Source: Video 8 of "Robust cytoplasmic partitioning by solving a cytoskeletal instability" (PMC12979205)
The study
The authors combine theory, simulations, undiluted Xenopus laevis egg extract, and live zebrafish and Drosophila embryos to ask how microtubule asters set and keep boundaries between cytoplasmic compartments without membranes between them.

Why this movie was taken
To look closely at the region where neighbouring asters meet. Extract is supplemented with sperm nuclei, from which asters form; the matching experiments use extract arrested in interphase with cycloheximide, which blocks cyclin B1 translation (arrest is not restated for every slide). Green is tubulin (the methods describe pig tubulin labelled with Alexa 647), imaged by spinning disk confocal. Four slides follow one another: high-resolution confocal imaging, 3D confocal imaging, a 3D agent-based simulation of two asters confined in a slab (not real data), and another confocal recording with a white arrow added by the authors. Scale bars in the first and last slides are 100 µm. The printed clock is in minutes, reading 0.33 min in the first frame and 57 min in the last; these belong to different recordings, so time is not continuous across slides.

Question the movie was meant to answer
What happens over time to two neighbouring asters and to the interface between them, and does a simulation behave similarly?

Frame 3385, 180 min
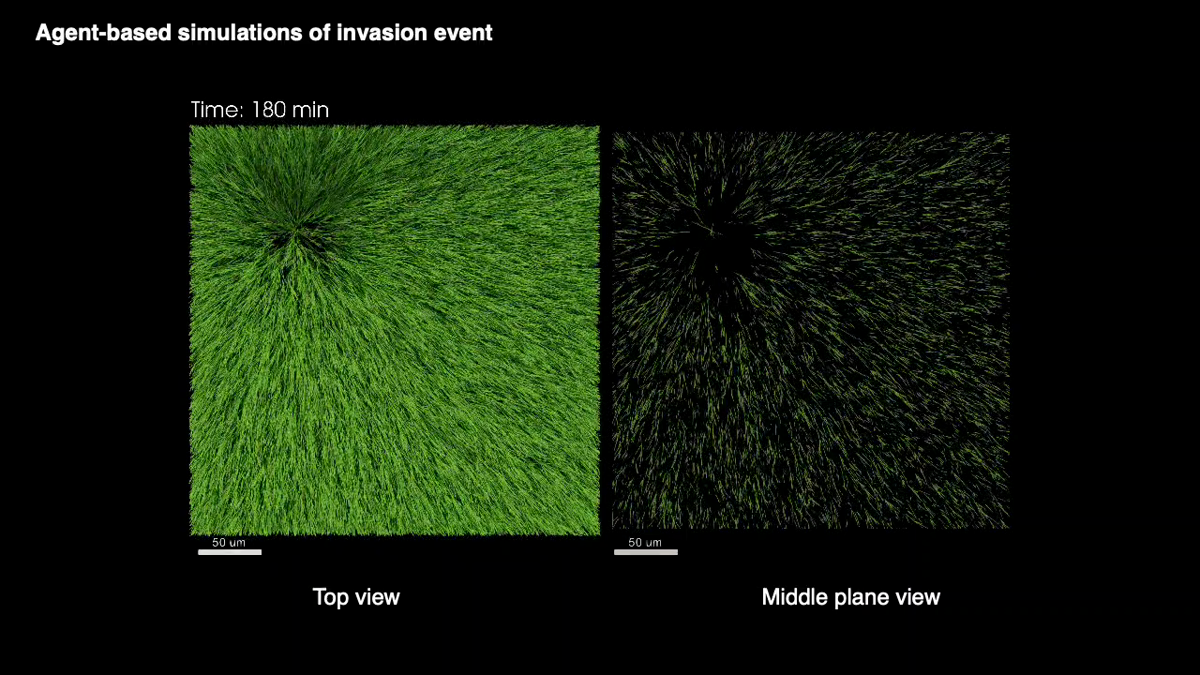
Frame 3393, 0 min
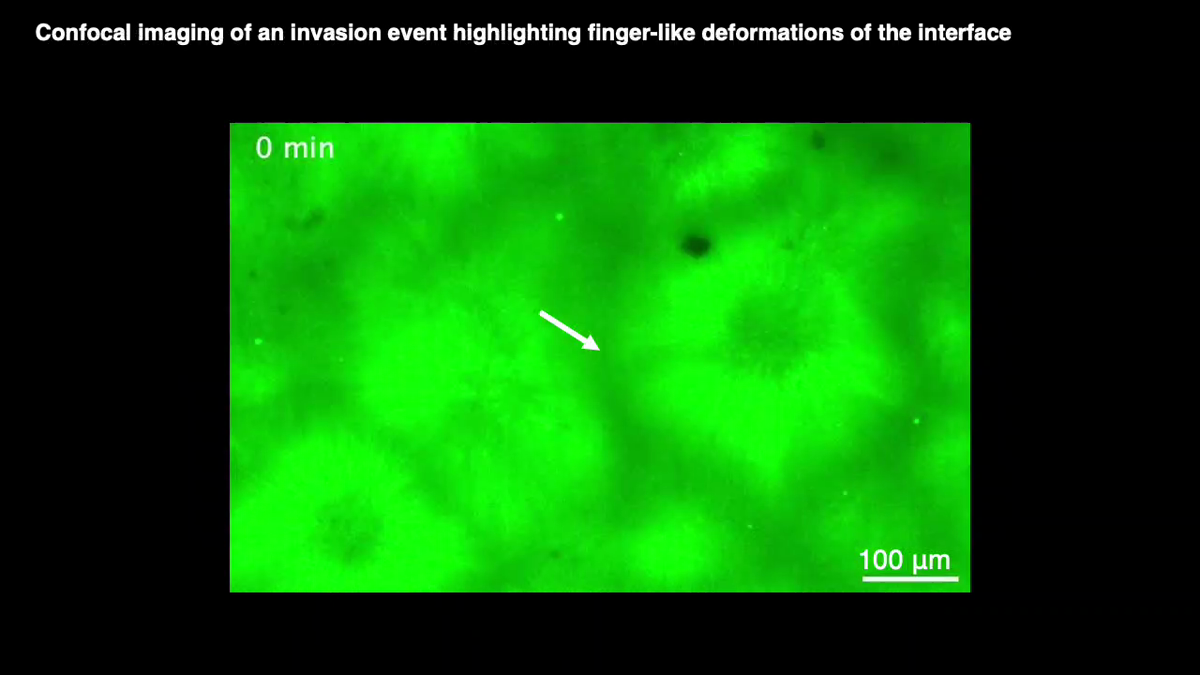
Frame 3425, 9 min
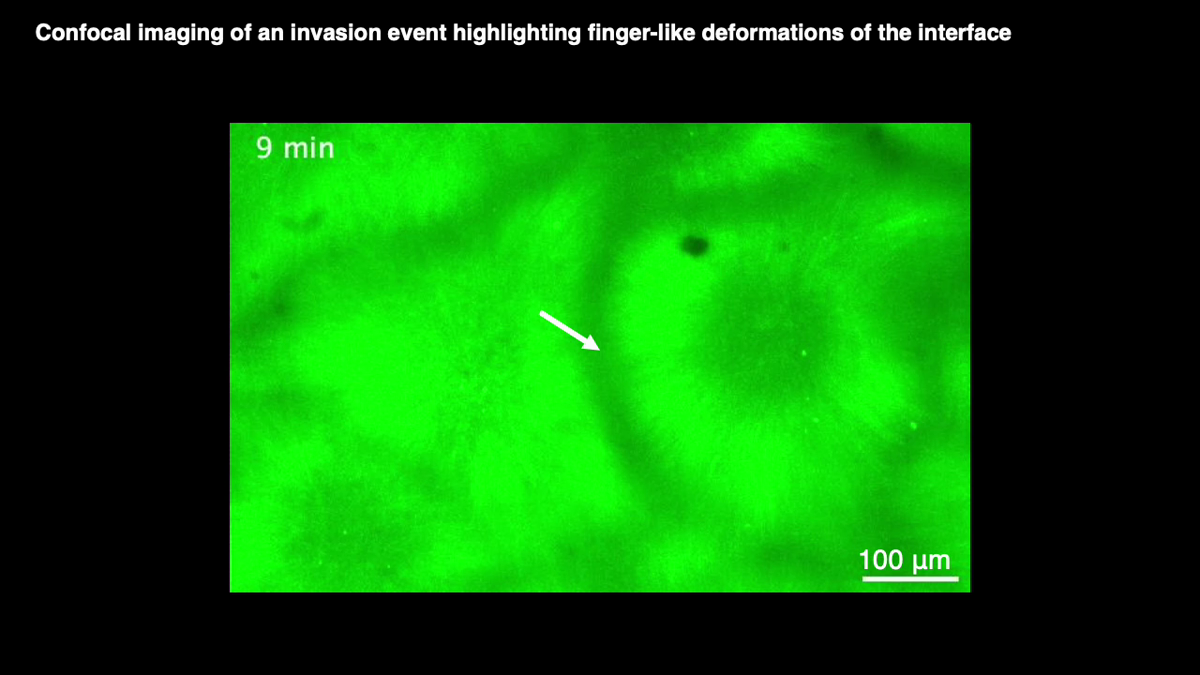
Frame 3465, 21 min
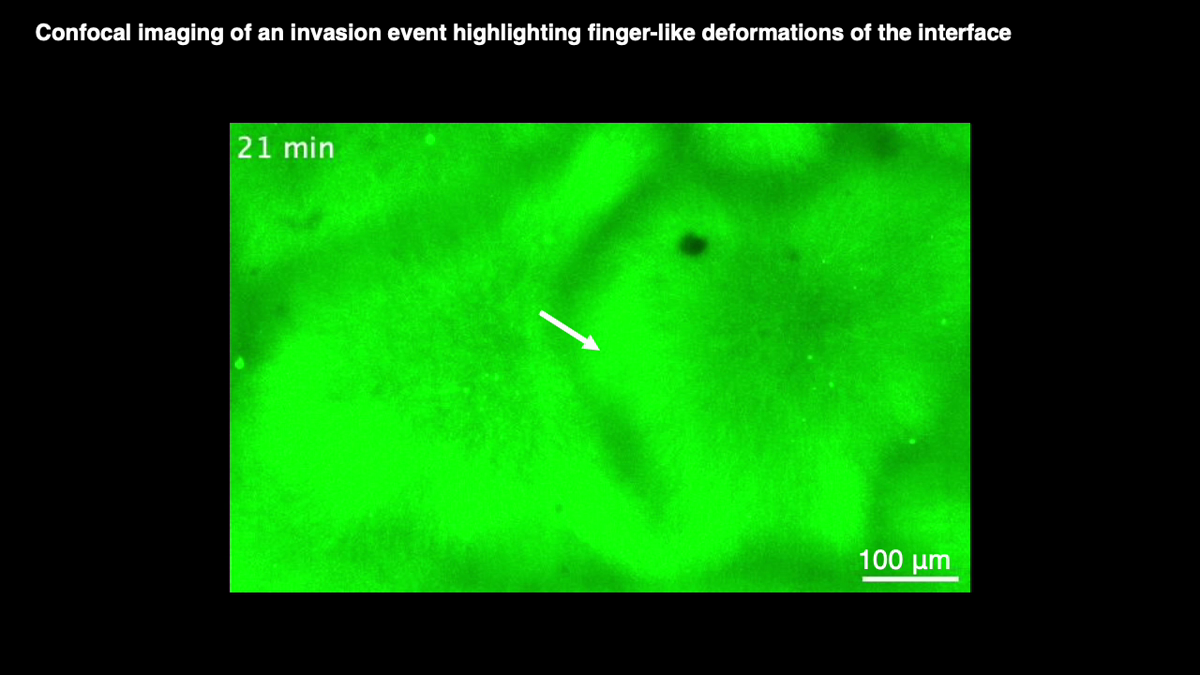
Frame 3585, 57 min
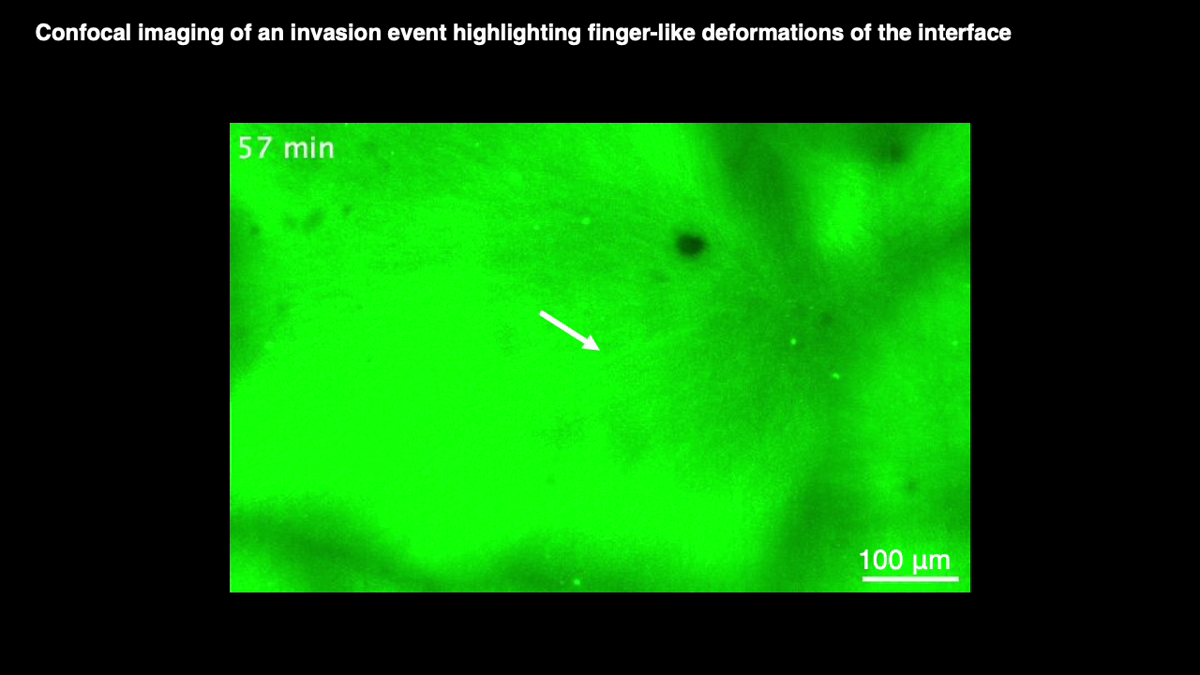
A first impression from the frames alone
The winner becomes a one-sided aster with a hostile boundary close to its own centre. As this aster takes the territory beyond the arrow, the opposite boundary moves about 65-100 µm toward its centre. By 57 min tubulin-poor bands approach the core from above and below, so most of its array fans toward the conquered side. In the model, arrival of a front near a centre precedes rapid collapse. By analogy, this winner could be the next loser, and invasions could occur in chains rather than producing a stable victor.

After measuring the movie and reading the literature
A winning aster gets squeezed from behind
In cell-free frog egg cytoplasm, one star-shaped microtubule array that was taking over a neighbour had another border close in from behind, and in one wider movie 3 of 5 arrays that had already gathered extra nuclei were later lost to neighbours, which is no more than chance would give.

Two things cannot be claimed. The clip ends before the winner's fate is known, so 'next loser' is a forecast. And the one test available of whether winning makes an aster vulnerable came out without support: in Video 5, 3 of 5 asters that had clearly gathered other nuclei were later lost, against 1 of 4 others (P about 0.36).

Without cell-cycle resets, microtubule asters in frog egg extract take over one another, which the source paper describes as pairwise invasion and hours of coarsening. The finding concerns the far side of one winning aster.

The observation holds for that single aster. On all five rows with a clear valley, the dark band on its right moves inward by 75-119 µm while a fixed speck shows no matching drift. A sixth row fails because it crosses the dark core. The band fades as it arrives. Fibres on the right lose radial order most, though the signal is weak and the west also dips in the last frame. How close the band comes is not resolved: near the core it merges with the core's own darkness. The upper band is a narrowing neighbour that stalls, so 'from above and below' overstates it.

Video 5 shows that winners can become losers. A sat 66-82 µm from a boundary for about 25 min; the boundary dissolved and its nuclei moved into the neighbour. E, with nuclei at one end of a fan-shaped array, lost them across the near side. But the two largest collectors survived. A close boundary does mark the four losers from the four survivors at 54 min, yet only after the fact, in 6 of 9 detection settings, poorly at 45 min, and the amount of nuclei does nearly as well (0.94 against 1.0). Cause is therefore untested.

The simplest account is that every flank is its own contest. The paper nearly says so: its mass measure counts only the array from centre to shared boundary, and its hours of coarsening imply winners meeting again. The eight figures I opened do not follow a winner into its next contest, nor does the nearest outside paper I opened, PMC7759381.

I keep it as a real but modest new case of a known kind. The deciding experiment is long imaging of many fields with nuclei marked, asking whether closest boundary predicts loss once nuclear amount and territory are matched.

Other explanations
1. Winning causes rear weakness, giving chains. For: the rear is first tracked at 18-24 min, about when the front opens. Against: 2 of 5 collectors in Video 5, including the two largest, survived; no enrichment (P about 0.36). About 8%.
2. Focus, drift or display artefact. For: saturation, failing focus fit, boundary unresolved near the core. Against: fixed speck, 5 rows agree, the order lost is mainly on one side. About 5% for the main movement; higher for any distance under about 40 µm.
3. The loser is set by its amount of nuclei or its size, not by its nearest boundary. Tested in Video 5, 4 losers against 4 survivors (score 1 = perfect separation, 0.5 = none). At 54 min nuclear area scores 0.94, ray-cast territory 0.75, nearest boundary 1.0 at the chosen setting. So nuclear amount does almost as well and cannot be excluded. About 45% that it matters as much or more.
4. Dynein recentres the winner and rescues it, as the paper describes for nuclei. The focus here moved towards the rear instead, but recovery after 57 min cannot be excluded.

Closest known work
PMC12979205 (source; passages and figures opened): nearest. Same invasion, coarsening and centre-to-boundary mass rule. Left as new: one description of a winner being squeezed from behind, and a count of winners later lost (3 of 5) in the authors' own Video 5.
PMC7759381 (passages opened): interphase asters in Xenopus extract; interaction zones stay still while centrosomes move away from them, leaving centres off-centre. Same boundary; the passages read do not describe invasion from behind.
PMC5207775 (opened for keywords, no match): autocatalytic aster growth as a travelling wave.
PMC12516129 (abstract only, not opened): acentrosomal asters forming compartments.
Five searches found nothing on winners later losing.

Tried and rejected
Enrichment of losers among winners: 3 of 5 against 1 of 4, not supported. Nearest boundary as predictor: depends on the setting; fails at ridge width 5 px with the strict threshold (0.44-0.56) and is weak at 45 min (0.56-0.88). Row 250 in Video 8 contradicts the inward trend because it follows the dark core. Distances below about 40 µm: not resolved. Fibre-focus fit: 10-20 px scatter, fails at 54-57 min. First Video 5 map caught debris (E at 3 µm), so only long ridges were kept. Ray-cast areas leak through gaps and gave 0 for C at 57.6 min. Dynein-inhibited and bead movies were seen on sheets only, no rear-boundary measurement.

